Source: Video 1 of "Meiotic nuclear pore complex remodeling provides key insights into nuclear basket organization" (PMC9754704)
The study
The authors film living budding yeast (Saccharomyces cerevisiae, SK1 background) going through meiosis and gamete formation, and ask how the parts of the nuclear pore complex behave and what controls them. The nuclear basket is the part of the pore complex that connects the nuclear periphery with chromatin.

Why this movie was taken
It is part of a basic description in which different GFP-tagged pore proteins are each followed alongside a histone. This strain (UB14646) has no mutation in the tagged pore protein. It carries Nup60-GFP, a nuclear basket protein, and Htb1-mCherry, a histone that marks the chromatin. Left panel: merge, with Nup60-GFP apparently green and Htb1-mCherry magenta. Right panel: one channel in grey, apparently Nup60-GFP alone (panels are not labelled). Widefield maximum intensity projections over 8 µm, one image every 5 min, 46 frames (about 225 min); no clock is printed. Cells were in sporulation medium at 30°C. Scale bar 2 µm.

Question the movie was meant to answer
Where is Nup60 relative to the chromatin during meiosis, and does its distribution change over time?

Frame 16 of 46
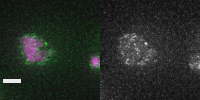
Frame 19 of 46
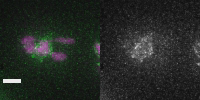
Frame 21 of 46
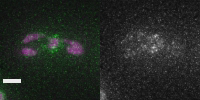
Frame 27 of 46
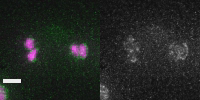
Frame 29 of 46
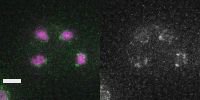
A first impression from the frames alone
Nup60 parts from outgoing chromatin in anaphase II, then reappears on all four gamete nuclei as the central signal falls. Seen: at frames 19 to 20 the four lobes lack a clear Nup60 rim while beads surround the central mass. By frames 24 to 27 beads edge both gamete pairs and the centre is only a fading haze. The reciprocal change suggests transfer of the same molecules. Established: core pore proteins are largely discarded at this stage while basket proteins return (PMC6711709). Inference: Nup60 leaves the discarded pores and rebinds gamete pores or inner membrane. Coincident destruction in the centre and new synthesis is not excluded.

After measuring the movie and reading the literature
Pore basket protein returns to gamete nuclei
As a yeast cell divides its nucleus into four gamete nuclei, the pore protein Nup60 first sits mostly on a central remnant and then, over about half an hour, builds up on the gamete nuclei while the remnant fades, as this paper and an earlier one already report.

One test is missing and cannot be run here: no one has marked central Nup60 and followed it to the gametes. What can be seen is the redistribution, and it is real in the one cell of this movie.

At anaphase II the chromatin leaves in four lobes while most beaded Nup60 stays around a central remnant. From frame 19 to 27, about 40 minutes, the centre falls from 69 to 16 display units. Lobe signal above off-chromatin pixels at the same distance rises from 10 to 38, on both sides, and beads appear there. Part of that rise may be compaction, because the histone also brightens, but Nup60 per histone still doubles, 0.19 to 0.44. The lobes are never quite empty, and four separate nuclei are distinct only from frame 28.

It repeats in 3 of 4 other basket movies: Nup2, Nup60-9A and Mlp1. The fourth, Nup60 without its lipid-binding helix, loses its central signal but shows no lasting lobe gain. In the single core-protein movie, Pom34 stays central, 83 to 73. Pom34 in the lobes does rise, from 3 to 22, so some core protein reaches the gametes too.

The movie cannot tell transfer from destruction plus new synthesis, and the summed signal is only roughly steady: it drops between frames 18 and 20, then holds. The paper supplies the tests. Nup60 tethered to the pore core stays in the discarded compartment. Nup2 made before meiosis is the pool that returns. Reviewer 2 had asked about degradation, and the authors answered with that experiment and with the later timing of compartment destruction. Blots show no collapse of Nup60. I infer, at about 0.87, that transfer is the main route for Nup60; tag exchange itself was shown only for Nup2, and whether Nup60 first binds pores or membrane is open.

None of this is new. Figure 1D shows this very cell, with two dots marking basket return; Figure 2G draws the model; Figures 3A and S1B,C show it in other strains. The 2019 eLife paper filmed the same strain and reported return within about 30 minutes. The first reader's inference was sound, but it restates the published account. What remains is a one-cell time course that agrees with it, so the score is low.

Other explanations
1. Destruction in the centre plus new synthesis: for, a reciprocal change alone fits it, the sum falls from f18 to f20, and reviewer 2 raised it; against, Nup2 RITE, the Nup60 tether, and the late timing of GUNC destruction. About 0.07 as main cause; a minor part is not excluded.
2. Whole pores moving into the lobes: for, Pom34 lobe excess rises 3 to 22 and per Htb1 0.05 to 0.24; against, the Pom34 centre persists while basket centres fall to about a quarter to a half. About 0.04 as main cause.
3. Haze, bleaching, focus, compaction or projection: compaction may add to the lobe gain; against it as the whole cause, matched-distance control, Htb1 normalisation, bead contrast and opposite trends. About 0.02.

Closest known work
PMC9754704 (opened): same cell, same event, same explanation. I did not see a plotted centre-versus-lobe time course for meiosis II in what I looked at; that is all that is left, and it is not a new finding.
PMC6711709 (opened): its Fig. 3 supplement 6B films the same strain, UB14646; basket proteins are briefly outside developing nuclei in anaphase II and largely return within 30 min. It has no tag exchange or tether for the basket in the passages read.
PMC7529410 (opened): Nup2 is an exception to GUNC sequestration; no Nup60 localisation in the passages returned.

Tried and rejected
Random shifts of the lobe mask as a null gave too few placements; replaced by a matched-distance control. Rim-to-core ratio fails on these small projected nuclei: the core is as bright as the rim even when beads are plain. Automatic lobe counts merge touching pairs. My first draft counted V7 as a weak repeat by eye; measurement does not support that. V3, V8, V9 and V10 were not opened (limit of five).

